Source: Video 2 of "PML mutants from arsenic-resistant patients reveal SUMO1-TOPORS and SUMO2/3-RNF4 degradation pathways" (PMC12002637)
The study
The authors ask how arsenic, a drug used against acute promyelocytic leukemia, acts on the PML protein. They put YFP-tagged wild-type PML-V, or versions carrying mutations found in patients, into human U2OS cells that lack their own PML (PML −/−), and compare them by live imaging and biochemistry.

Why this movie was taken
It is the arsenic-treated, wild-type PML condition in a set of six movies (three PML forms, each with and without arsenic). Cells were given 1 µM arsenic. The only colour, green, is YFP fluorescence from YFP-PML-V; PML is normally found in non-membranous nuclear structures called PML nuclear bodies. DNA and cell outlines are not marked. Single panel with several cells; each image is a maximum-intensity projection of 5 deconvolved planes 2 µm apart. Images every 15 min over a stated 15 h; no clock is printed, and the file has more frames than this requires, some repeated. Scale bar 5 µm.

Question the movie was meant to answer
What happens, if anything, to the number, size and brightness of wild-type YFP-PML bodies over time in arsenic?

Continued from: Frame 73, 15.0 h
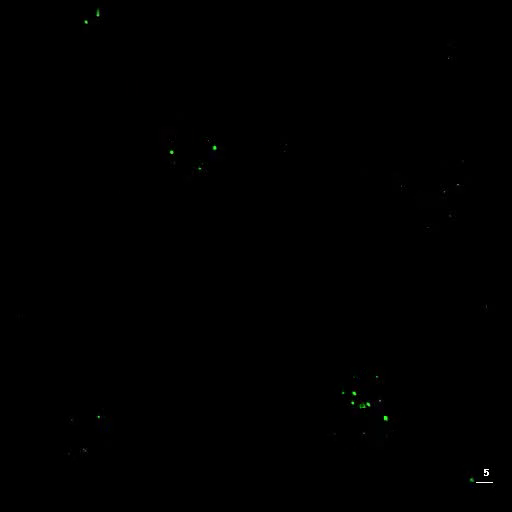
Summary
PML self-associates into nuclear bodies, and in these cells every visible body contains YFP-PML-V. From other work, arsenic drives PML SUMOylation, and RNF4 then ubiquitinates it for proteasomal destruction, with PML-V the isoform most readily degraded (PMC3889398); none of these modifications is visible here. At 0 h roughly a hundred bodies occupy about a dozen inferred nuclei, with very unequal stocks. Some bodies meet and a few probably merge, notably the large central body of the brightest nucleus at 0.4 h. Signal starts to fall almost at once: ten followed nuclei lose about a fifth by 0.9 h, nearly half by 2.4 h and over 60% by 3.7 h, mostly because bodies dim in place before they vanish. The well-stocked right-hand nucleus loses over 90% by 2.4 h, whereas the upper-left one is nearly unchanged until 6.7 h. By 6.7 h several nuclei have no visible bodies; the one above the brightest thins from four bodies to one between 8.7 and 10.7 h. Loss nearly pauses from 10.7 to 12.8 h, then resumes in the upper-left nucleus. Cells migrate and nuclei turn throughout, so depth changes and field exits add to the fall.

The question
In arsenic, wild-type YFP-PML bodies dim first and then become far fewer, from about 90 detectable bodies at 0.2 h to about 16 at 14.6 h, when summed signal is down about 85%. Size does not change in one direction: the brightest nucleus gains a larger central body by coalescence, which later shrinks but still holds a growing share of that nucleus's signal. The untreated movie differs clearly: it keeps about 100 bodies at the start and about 90 at the end, and its signal falls only about a third, which bounds bleaching and cell exit if the imaging matched. Arsenic-treated A216T cells also keep their body number, although their signal falls too. Attribution to arsenic is therefore well supported within these single fields; degradation itself needs biochemistry. Rates are approximate, because display values saturate, labelled times run up to a tenth long for 15-min imaging, and the 15.0 h image overlays 13.9 and 14.6 h.

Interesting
Depletion is very uneven, and starting stock does not predict it: the fraction of signal left at 2.4 h ranges from 7% to all of it, without relation to the amount at 0 h. Cells may differ in arsenic uptake, SUMOylation, RNF4 or new PML synthesis. I am fairly sure of the pattern, not the cause. Integrated raw intensity per nucleus in full 3D stacks, with and without RNF4, would separate these. Small bodies do vanish first, but they may simply cross the visibility threshold sooner at the same fractional loss.

Contact often fails to become fusion: two-lobed bodies reopen and close pairs stay apart (1.1 to 2.4 h). PML-V exchanges very slowly at bodies in other cells (PMC2854101), so the scaffold may be gel-like, or chromatin may restrain it. Clumping does not need arsenic: one untreated cell appears to divide with its PML gathered into a few large aggregates, as known for mitosis (PMC6721746). Fast 3D imaging and FRAP, with and without arsenic, would test this.

Loss nearly stalls between 10.7 and 12.8 h, and faint bodies appear later in depleted regions. Resynthesis might balance degradation, or a resistant fraction might persist; I am unsure, because focus or new arrivals could explain both. A photoconvertible PML tag with a nuclear marker would distinguish old from new protein.

